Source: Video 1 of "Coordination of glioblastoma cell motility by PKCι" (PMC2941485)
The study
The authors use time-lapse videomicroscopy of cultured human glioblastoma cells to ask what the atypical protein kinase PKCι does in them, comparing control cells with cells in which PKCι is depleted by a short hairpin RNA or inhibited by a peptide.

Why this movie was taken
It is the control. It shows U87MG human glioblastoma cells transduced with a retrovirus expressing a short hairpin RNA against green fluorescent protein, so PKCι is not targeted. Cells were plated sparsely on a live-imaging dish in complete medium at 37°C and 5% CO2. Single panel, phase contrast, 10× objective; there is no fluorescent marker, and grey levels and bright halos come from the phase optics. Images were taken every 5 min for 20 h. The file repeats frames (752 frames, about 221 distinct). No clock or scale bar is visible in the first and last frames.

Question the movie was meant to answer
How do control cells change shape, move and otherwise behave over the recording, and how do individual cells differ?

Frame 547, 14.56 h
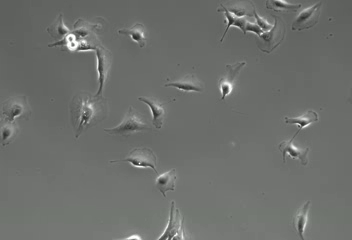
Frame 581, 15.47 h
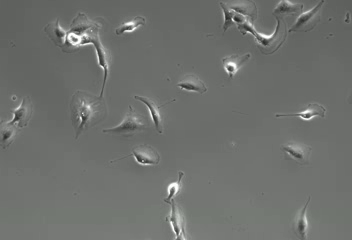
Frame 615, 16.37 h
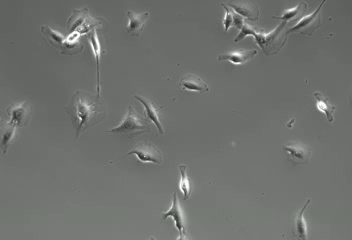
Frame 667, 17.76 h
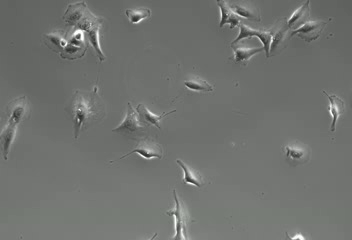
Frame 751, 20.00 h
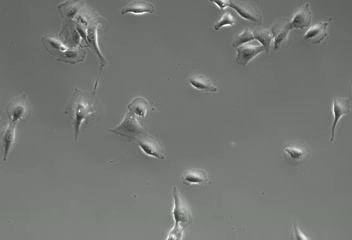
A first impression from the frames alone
A tail swelling outlasts its tether, then a spike continuous with another cell appears at the same place. Seen: a swelling forms on the stretched tail at about 16.4 h, stays beside the stellate cell as the tether thins (17.3-17.8 h), is rounded at 18.3-18.9 h, then is replaced from about 19.2 h by a spike continuous with the stellate cell margin and pointing along the old tether. The former spindle sends a fine process back toward it by 20.0 h. Inference: the stellate cell may capture or fuse with left-behind cytoplasm, protrude along a retained adhesive fibre, or re-establish a link along an invisible membrane thread. Swellings on retraction fibres are known in other cells as migrasomes, but phase contrast cannot identify one.

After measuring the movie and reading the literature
Left-behind tail swelling stretches back toward its cell
In one case, a small swelling stayed at a neighbour's edge when a glioblastoma cell's stretched tail thinned out of sight, and about an hour later it lengthened outward near the old tail line while the departed cell sent a thin process toward it.

This is one event. Of five tether losses followed in two movies, one was followed by growth from both ends; four were not. The decisive tests, two-colour ownership and ablation, cannot be run on phase contrast, and spikes at other margins were not counted.

What is seen. A spindle-shaped glioblastoma cell moves away from a flat stellate neighbour, and its tail is drawn into a thread whose foot rests on the neighbour's margin. A swelling forms at the foot at about 16.3-16.6 h. The thread then thins until its contrast is close to an empty parallel line, from about 18.4 to 19.7 h. Averaging shows no distinct fibre at 18.7-19.7 h, although compression could hide one.

The first reader saw the swelling 'replaced' by a spike. That is wrong. The dark body is present in every distinct frame: it rounds, retreats about 3 px, then from 19.3 h lengthens outward by about 11 px. From about 19.7 h the spindle sends a process toward it. Old and new lines agree within 0-3 px where both can be measured, but the middle of the gap is near noise. A faint line in the last frame is seen only by eye, so reconnection is not shown.

What is untested. I favour re-use of an old retraction fibre or adhesive track, at about even odds. The coincident axis and the two-sided growth support it, and beads on another old fibre lengthened along it before rounding. Several results go against it: four of five losses had no such sequel, averaging found no fibre, and the swelling lengthened about 0.4 h before the returning process appeared. The streak joining it to the stellate cell, although older than tether loss, nearly doubled as the tether thinned. That suits the rival in which the stellate cell captured, fused with or always owned the swelling. I cannot tell which is right.

The source paper says only that control cells retract a trailing process; the passages and Figures 1-3 do not show this event. The nearest paper opened, PMC10931022, describes U87 threads formed by separation, with bulges, that shorten again as cells approach. What remains new is one instance of near-invisibility for about an hour followed by growth from both ends. I rate it a new case of a known kind, of low to modest interest.

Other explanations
1. Stellate cell captured or fused with the swelling, or owned it, and itself protruded (about 0.35). For: the dark streak joining them strengthens from -7 to -13 while the tether thins, and weakens as the body lengthens. Against: the streak already existed before tether loss, and the swelling first appears on the tail. Not decidable from grey level.
2. Chance protrusion at that margin point (about 0.1). For: one event; spikes elsewhere were not counted. Against: same spot, same axis, same object, and the spindle grows toward it.
3. Drift, debris or codec artefact (less than 0.02): debris speck fixed, object tracked continuously.
4. Within the best reading, an adhesive track without membrane is about 0.2; a thread is about 0.3. Nothing here separates them.

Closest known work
NEAREST: PMC10931022 (opened, passages), live U87 MG cells. Tubes form only by cell separation, behave like 'sticky threads', shorten again as cells approach, and carry bulges. Same: cell line, stretched threads, bulges. Left as new: one case of apparent loss for about an hour, then growth from both ends near the old line; not found in the passages read.
PMC10826056 (opened, passages): migrasomes and retraction fibres in U87MG and LN229. Same: swellings on fibres of the same cell type. Different: no return along a fibre in passages read.
PMC9023195 (review, opened, passages): migrasomes grow on retraction fibres, fibres break, neighbours take them up. Same: left-behind swelling beside another cell. Different: here it lengthens; uptake is untested.
PMC9950420 (not opened; abstract): membrane swellings on retraction fibres become migrasomes. PMC11900186 (not opened; abstract): tension drives bulging.

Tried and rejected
Replacement by a new spike: rejected, one object in all distinct frames. Gap contrast as proof of reconnection: dropped, since the tips enter the window. Component shape measures: discarded, mask merged with the stellate cell's streak. Whole-frame drift estimate: unreliable. Averaging for a hidden fibre: none distinct at 18.7-19.7 h. Tether losses with no two-sided regrowth, 4 of 5: lower-right sister pair at 3-5.5 h, right-hand pair at 14-15.5 h, left pair after about 7.7 h, and the pair in the PKCι shRNA movie. Beaded fibre near mid-field, not counted among the five: its bead rounded, then drifted to the cell, with no relinking. Searches on fibre re-use and fragment re-fusion gave no matching paper, weak evidence of absence.

